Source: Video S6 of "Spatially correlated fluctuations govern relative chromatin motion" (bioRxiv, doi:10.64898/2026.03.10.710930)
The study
The authors track pairs of fluorescently labelled DNA loci in living fly embryos and mouse embryonic stem cells (mESCs), and compare their motion relative to each other with polymer models.

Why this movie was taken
To test the role of energy-dependent processes in locus motion. The mESC line carries TetO and LacO arrays 150 kb apart. Cells were treated with 1 μM rotenone and 6 mM 2-deoxy-D-glucose for 1 h before imaging to deplete ATP. Left panel, green: LacI*-eGFP, labelling the LacO array. Right panel, orange: TetR-tdTomato, labelling the TetO array. Both are shown as maximum intensity projections (9 z-planes, 0.3 μm apart; widefield microscope, oblique illumination). One frame every 2 s for about 5 min; clock in min:s. Scale bar 5 μm. The small black circle in each panel is not explained; it presumably marks the tracked spot.

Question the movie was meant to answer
How do the two labelled loci move, individually and relative to each other, in a cell treated to deplete ATP?

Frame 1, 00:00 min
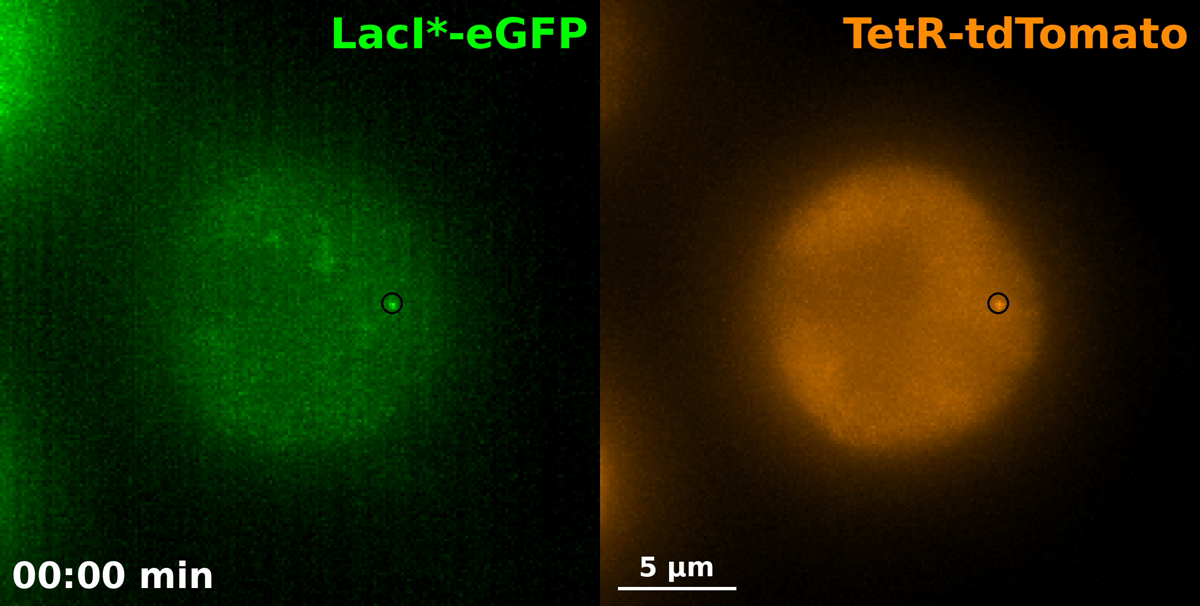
This is the nucleus of a living mouse embryonic stem cell, in which one stretch of chromatin carries two repressor-bound arrays 150 kb apart: LacI*-eGFP on LacO and TetR-tdTomato on TetO. Unbound repressor fills the nucleoplasm, outlining a nucleus about 12 μm across, and the arrays stand out only where many copies gather. TetR-tdTomato is weaker in broad central areas, probably nucleoli or dense chromatin that hold less of it. LacI*-eGFP also shows a few fainter patches elsewhere, perhaps nonspecific accumulations.

Chromatin is a polymer jostled by thermal collisions, so each locus wanders while its neighbours along the fibre pull it back. ATP-consuming machines such as polymerases, remodellers and loop-extruding cohesin may add to that motion. Rotenone blocks respiratory complex I and 2-deoxy-D-glucose blocks glycolysis, so the experiment asks how much motion remains when both ATP supplies are cut.

After an hour of treatment the nucleus is intact and rounded, with no condensed mitotic chromosomes. One circled spot per channel lies roughly 2 μm inside the nuclear edge, and the two are within about 0.3 μm of each other in projection, a gap that channel misalignment could partly explain. ATP itself is not reported, and one frame cannot show mobility.

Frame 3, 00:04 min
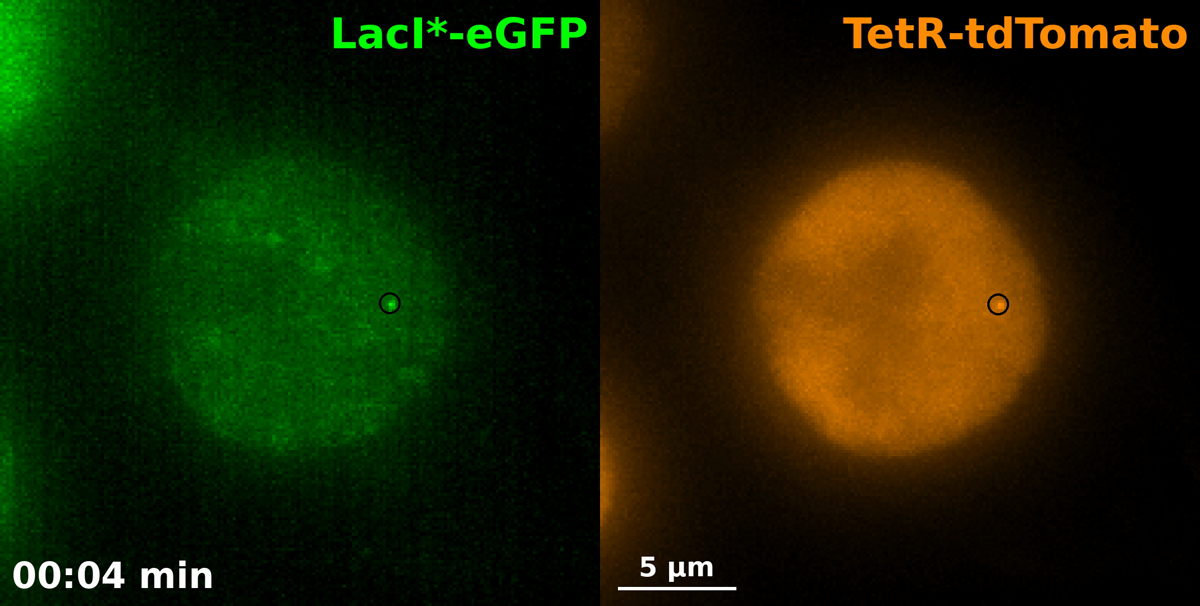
Over these 4 s, both loci stay almost where they were, held within their patch of chromatin. LacO and TetO each shift by only about 0.05 µm, but away from each other, so their projected separation opens from about 0.27 to 0.37 µm. Steps this small are what a chain segment tethered by its neighbours would take under thermal kicks, but they are also close to the localisation error. They cannot yet show whether ATP loss has slowed the loci, since untreated loci can also move little in a few seconds.

Both arrays keep their bound repressor, as each spot stays compact and distinct. The nuclear edge and the TetR-poor interior regions sharpen without any real widening of the nucleus, while the fainter LacI*-eGFP patches change in prominence. Because these changes come together within seconds, a shift in focus is more likely than swelling or chromatin rearrangement.

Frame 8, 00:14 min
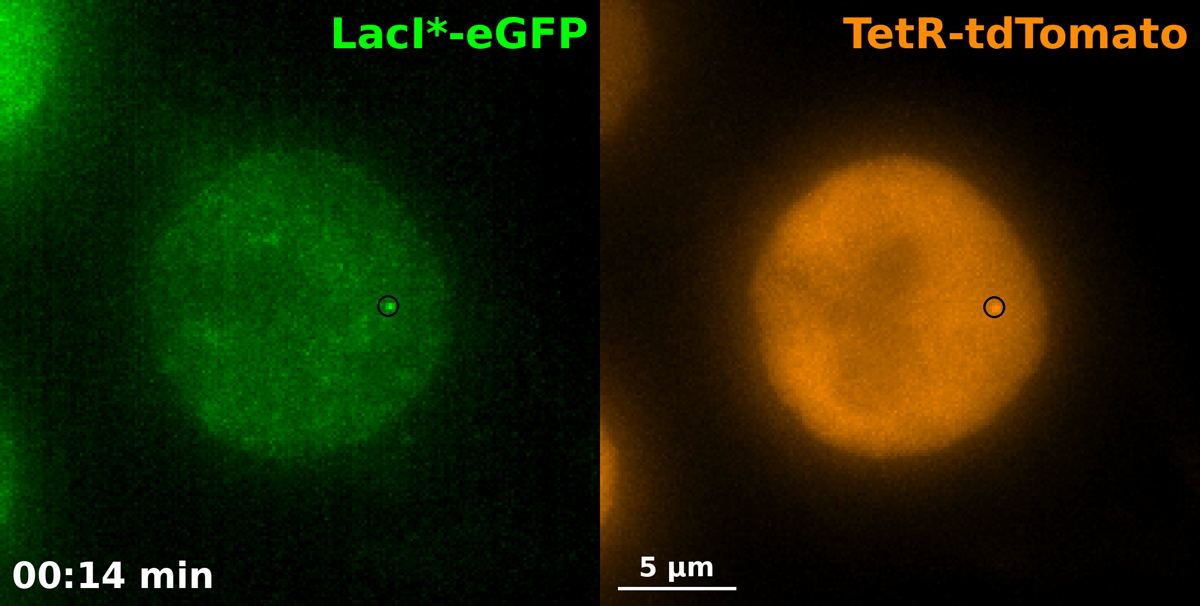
Both loci keep wandering within a small patch of chromatin, and over these 10 s the TetO locus moves more than LacO. TetO creeps about 0.2 µm toward the nuclear interior in several small steps. LacO follows more weakly from about 00:08, for a net displacement of about 0.1 µm in a broadly similar direction. The projected separation falls from roughly 0.37 to 0.25 µm, most of it by 00:10.

The nearby nuclear edge does not retreat with them, so whole-nucleus drift alone does not explain this. Their shared direction could mean the surrounding chromatin carries both, while the changing gap suggests some independent bending of the 150 kb linker. Thermal motion could produce both, although localisation error and movement in depth also affect the gap. One small approach is not evidence of active pulling, such as loop extrusion.

TetR-tdTomato brightens in this nucleus and in the neighbouring cells together, which points to display scaling and not to more repressor. The TetR-poor regions keep their layout, so the chromatin has not visibly reorganised.

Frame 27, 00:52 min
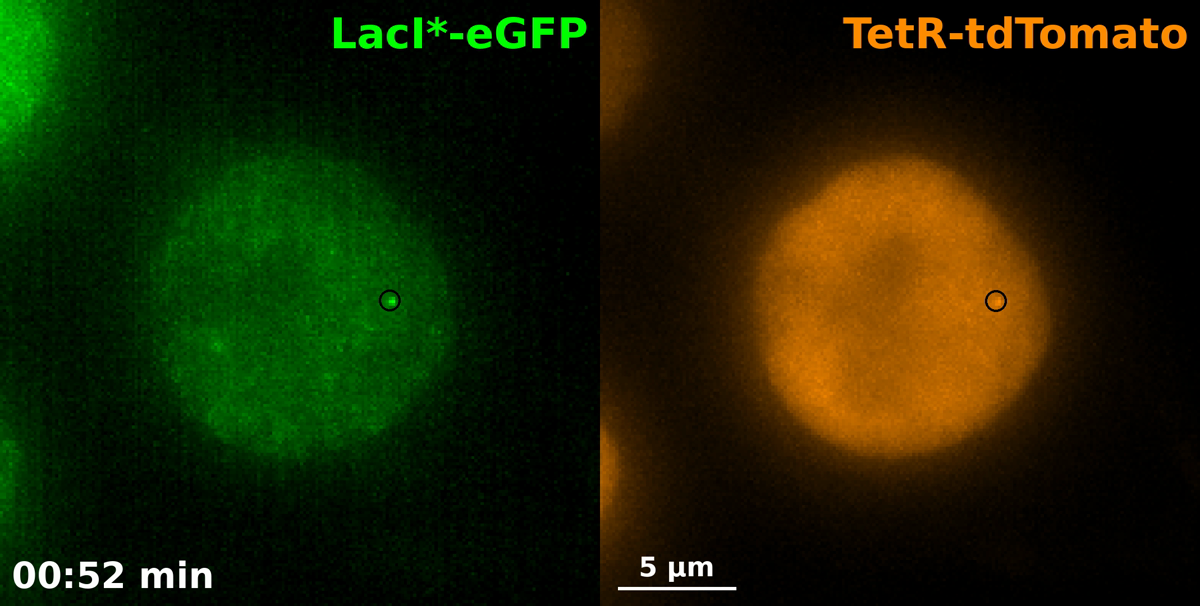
Both loci travel together over these 38 s, as expected of neighbours on one fibre carried by the same surroundings. LacO and TetO each shift about 0.25 µm in the same direction, roughly parallel to the nearby nuclear edge. Most of this occurs between about 26 and 32 s, after which they hover with small reversals. Their projected separation fluctuates around 0.15-0.3 µm and ends near 0.25 µm, so the linker shows no lasting stretch or compaction.

The nuclear outline does not move with them. However, a faint LacI*-eGFP patch on the far side of the nucleus shifts about 0.2 µm the opposite way at about the same time. That hints at a slight nuclear rotation, probably of only a couple of degrees, although the patch is diffuse. A local chromatin displacement remains possible. Shared motion of either kind inflates each locus's own path but largely cancels in their separation, which therefore reports linker dynamics better. Motion clearly persists after treatment, but how much ATP loss has reduced it needs the untreated comparison.

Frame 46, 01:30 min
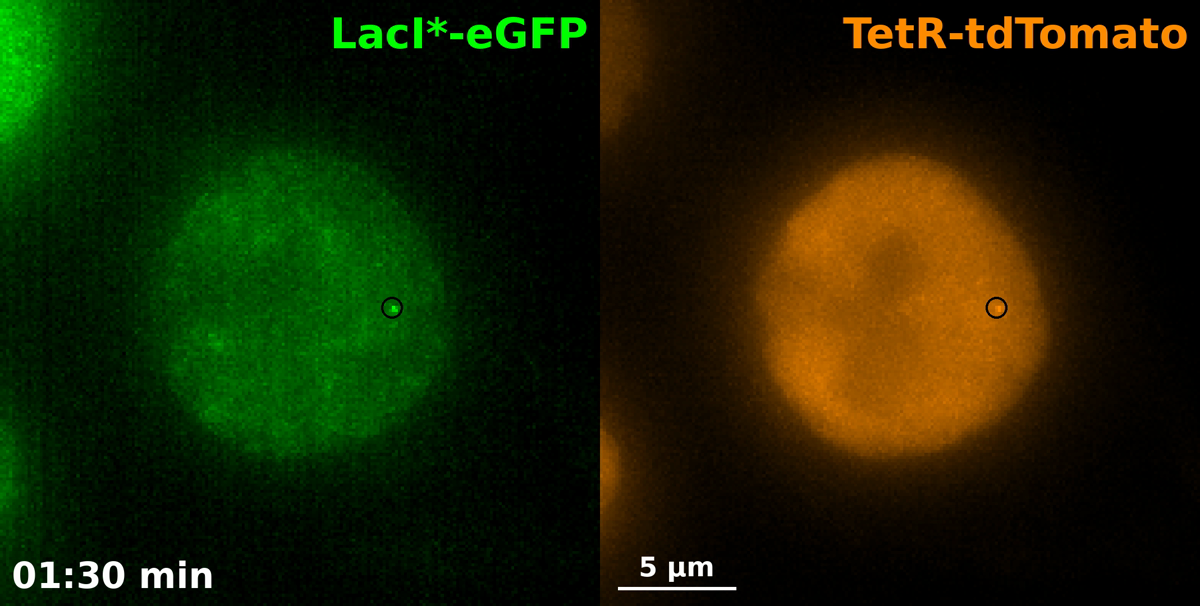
Both loci now reverse and move as a pair back the way they came, so most of the displacement is probably shared by the surrounding chromatin or the nucleus. LacO and TetO each travel about 0.3 µm along the nearby nuclear edge, in the opposite direction to the previous interval. They do so in two spurts, the faster between about 00:58 and 01:08 and a second between about 01:20 and 01:28; at the very end both step back by about 0.1 µm.

The two arrays stay about 0.2-0.25 µm apart, so the 150 kb linker shows no clear compaction.

The nuclear outline hardly moves, but the pattern of repressor-rich and repressor-poor regions turns by roughly 1-2° in the direction of the loci, reversing the earlier turn. This supports a slight nuclear rotation back and forth. A turn that small accounts for only about a third of the loci's path, so local chromatin flow probably adds to it. Intermittent, reversing motion like this does not require motors, and without ATP readout or the untreated cell, its energy dependence stays open.

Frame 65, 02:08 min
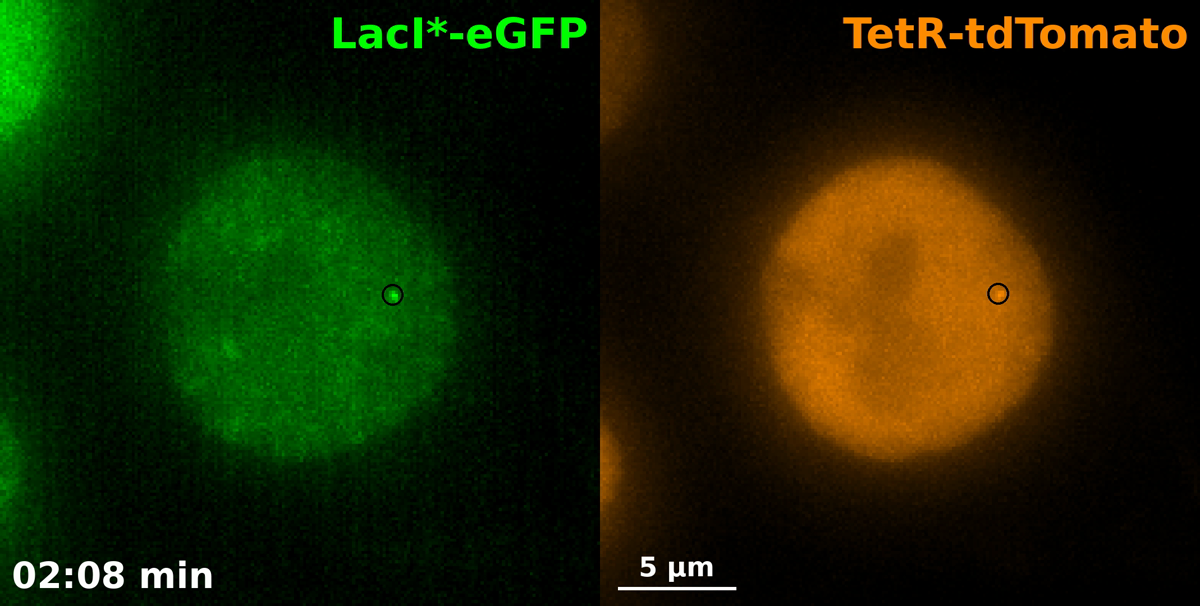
Both loci reverse again and are carried along together by about 0.55-0.6 µm roughly parallel to the nearby nuclear edge, their largest shared displacement so far. They creep until about 01:48, then cover most of the distance by about 02:04 and slow. LacO and TetO stay about 0.2-0.3 µm apart, so the linker shows no clear change although each locus travels about twice that distance.

Nuclear rotation now looks likely. The outline shifts only about 0.2 µm, in a different direction, while the whole pattern of repressor-rich and repressor-poor regions turns by about 6-8° the same way as the loci. The LacI*-eGFP patch across the nucleus moves inward and opposite to the loci along the nuclear edge, as the far side of a turning body should. A turn this size would carry loci lying about 4 µm from the centre by 0.4-0.55 µm, most of what they travelled.

Microtubule motors can grip and move nuclei in other cells, as in migrating neurons (PMC11310688), at an ATP cost. Here, residual ATP or passive relaxation of cell shape could turn the nucleus; the movie cannot distinguish them. Thus the long paths of the individual loci do not by themselves show that chromatin motion survives ATP loss.

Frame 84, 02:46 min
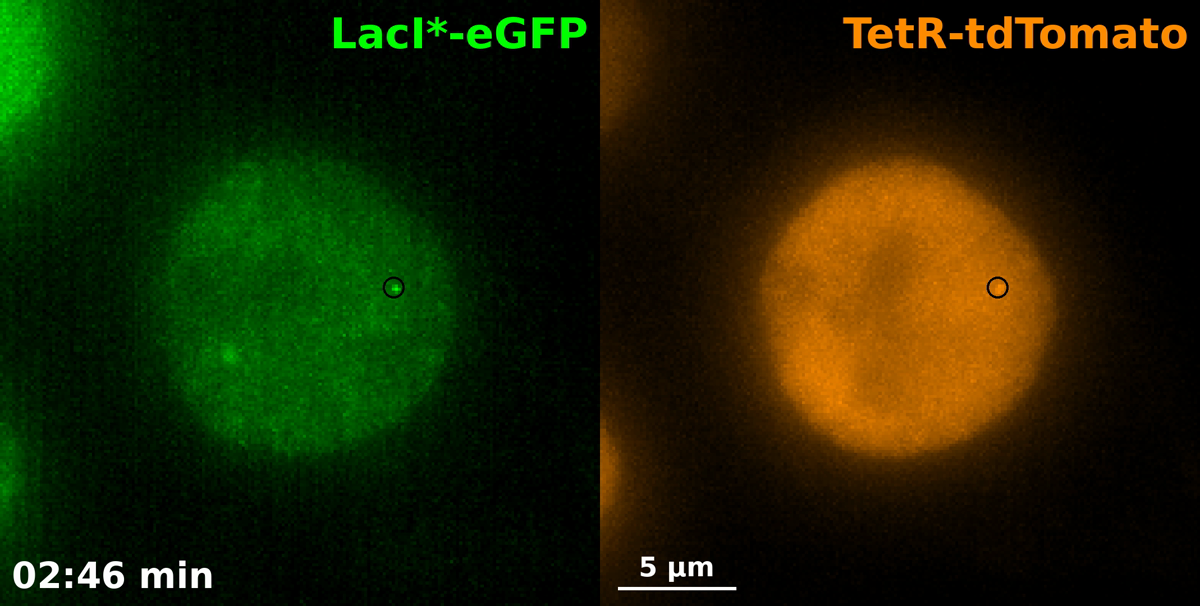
Both loci are still carried together along the nuclear edge, but more slowly and evenly than in the previous interval. LacO and TetO each drift about 0.25-0.3 µm in the direction they were already going, mostly as a steady creep from about 02:14 onward. Their gap fluctuates between about 0.15 and 0.3 µm and ends at the low end, so this could be ordinary bending of the 150 kb linker, movement in depth or localisation error.

Nuclear rotation continues but has slowed. The pattern of repressor-rich and repressor-poor regions turns by only about 1-1.5° the same way as before, the LacI*-eGFP patch across the nucleus shifts by little more than 0.1 µm the opposite way to the loci, and the outline hardly moves. At the loci's distance from the centre this turn supplies only about 0.1 µm. The rest of their shared drift therefore probably comes from local movement of the chromatin around them, or from a tilt of the nucleus that projection hides. Slow relaxation of the cytoskeleton or residual motor activity could sustain such motion.

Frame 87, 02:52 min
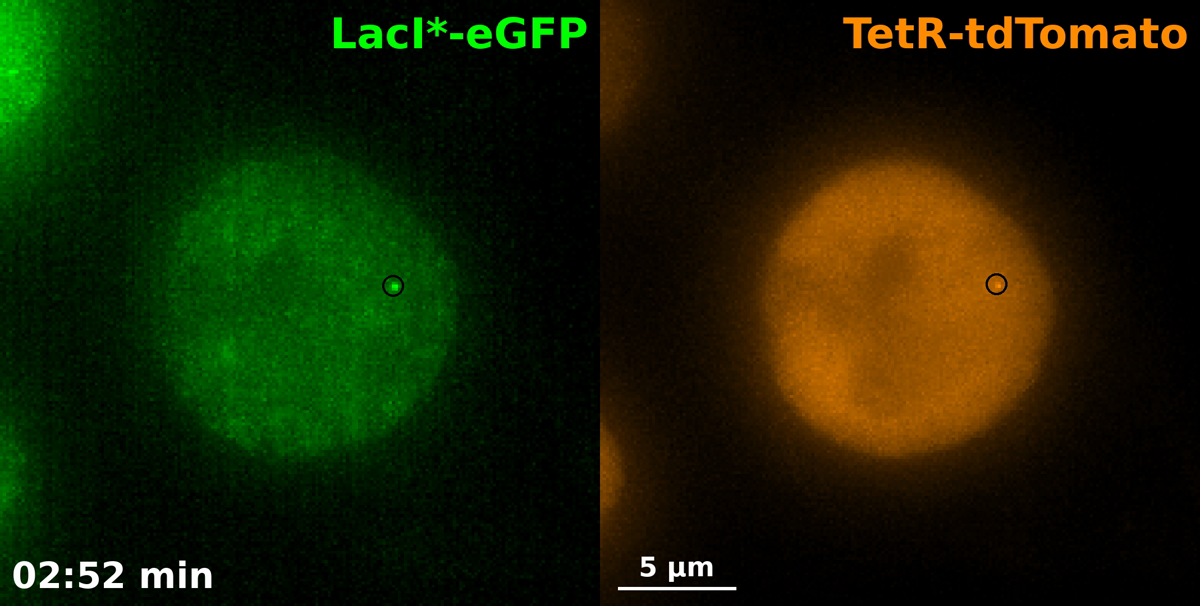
Both loci mostly hover in their chromatin neighbourhood for 4 s, moving little beyond the localisation error, and then step together in the last 2 s. LacO and TetO each shift by about 0.1-0.15 µm in that step, along the nearby nuclear edge in the direction of the earlier drift. Their projected gap opens to about 0.27 µm and returns to about 0.15 µm, so the linker shows no lasting stretch or compaction. Thermal jostling of a tethered chain is enough to explain the changing gap, and the common step probably belongs to their shared surroundings.

The LacI*-eGFP patch across the nucleus weakens without clearly moving, so this interval adds no support for rotation. Nucleoplasmic TetR-tdTomato dims along with the neighbouring cells while its poor regions keep their layout, which suggests display scaling and not repressor leaving the nucleus. With so short an interval, the effect of ATP loss on mobility stays open.

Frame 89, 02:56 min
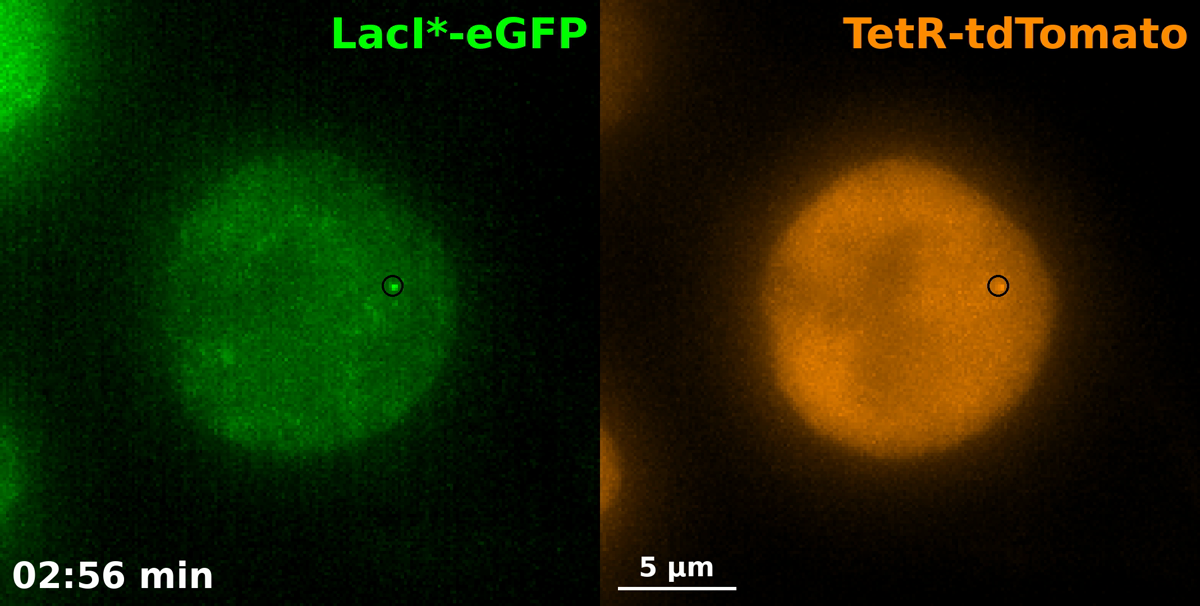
Both loci stay tethered in the same chromatin neighbourhood, and these 4 s show only small jitter. LacO hardly moves, while TetO shifts by about 0.1 µm, first along the nearby nuclear edge and then slightly toward it. The projected gap therefore opens from roughly 0.15 to 0.28 µm, within its earlier range. This weakens any reading of the recent close approach as lasting compaction. Thermal bending of the 150 kb linker is probably enough to explain it, although localisation error or movement in depth could produce the same change.

Neither the nuclear outline nor the LacI*-eGFP patch across the nucleus shows a clear turn, so the slow rotation suspected earlier is not detectable here. Nucleoplasmic TetR-tdTomato brightens again, reversing the recent dimming, while its poor regions blur but keep their layout. That supports display scaling or altered focus over a change in repressor level or chromatin organisation.

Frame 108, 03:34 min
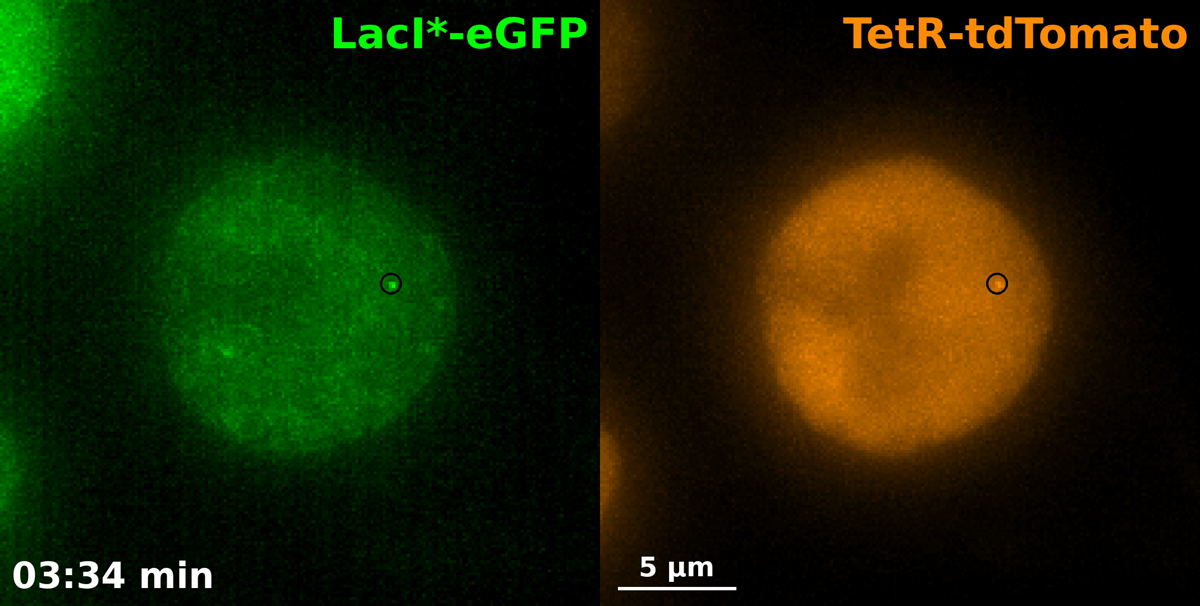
Both loci make a shared excursion and then come back, which points to the nucleus rocking rather than chromatin being displaced for good. LacO and TetO are carried together by about 0.5 µm along the nearby nuclear edge, mostly between 03:02 and 03:12. They pause until about 03:16, then drift back steadily, ending within about 0.15 µm of where they began.

The LacI*-eGFP patch across the nucleus moves the opposite way, by about 0.1-0.3 µm, and reverses with them. The pattern of repressor-rich and repressor-poor regions also turns, by about 2-3° with the outward move and about 3.5° back. This is good support for rotation, although the outline is too round to show it. A turn of this size accounts for roughly half of the loci's excursion, so the chromatin around them probably also shifted locally. One-way relaxation of cell shape, suggested earlier, does not by itself explain the reversal. Elastic recoil of the cytoskeleton, residual motor activity or rocking of the whole cell could. Thermal kicks would probably turn a 12 µm nucleus far less.

The loci mostly stay about 0.2-0.3 µm apart, with a brief dip to about 0.13 µm at 03:08, so the 150 kb linker mostly rides along and shows no lasting stretch or compaction.

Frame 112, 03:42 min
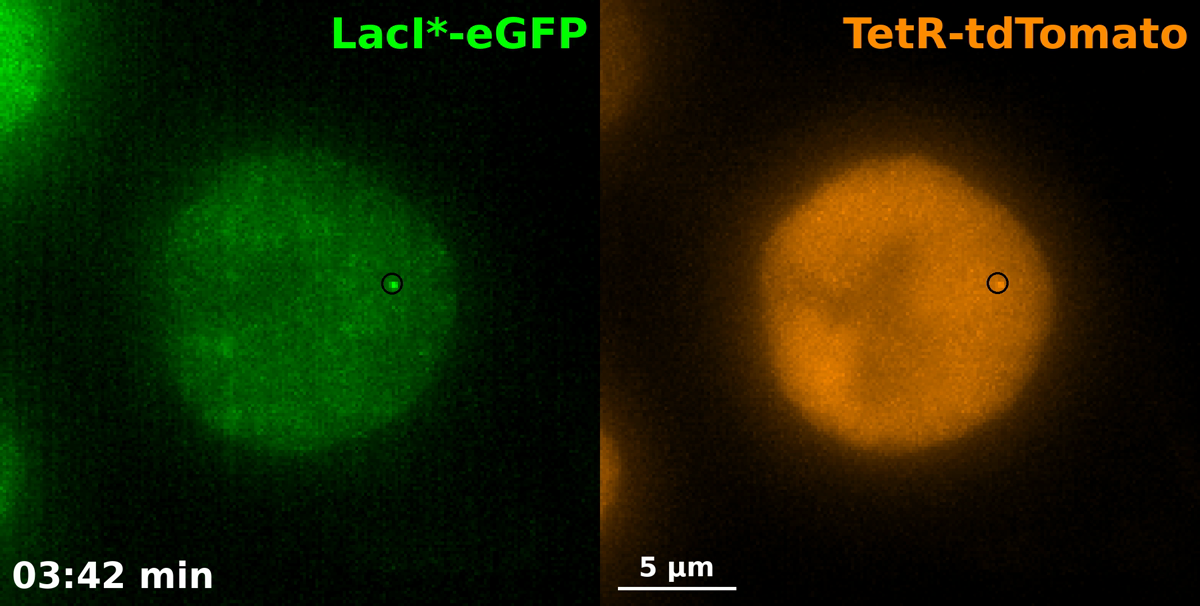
Both loci come to rest after their return drift, so the rocking suspected over the previous interval has paused or become too slow to detect in 8 s. LacO and TetO make steps of only about 0.05 µm, near the localisation error, with no sustained direction. Their projected gap stays near 0.27-0.3 µm, so the 150 kb linker again shows no measurable stretch or compaction. Thermal jostling of a tethered chain is enough to explain this, and a quiet spell this short is not evidence that ATP loss has frozen the chromatin.

The LacI*-eGFP patch across the nucleus fades until it is a poor landmark, so it cannot confirm that the turn has stopped. The LacO spot remains distinct, while nucleoplasmic TetR-tdTomato brightens along with the neighbouring cells and its poor regions keep their layout. Display scaling, perhaps with a slight change in focus, is more likely than repressor release or chromatin condensation.

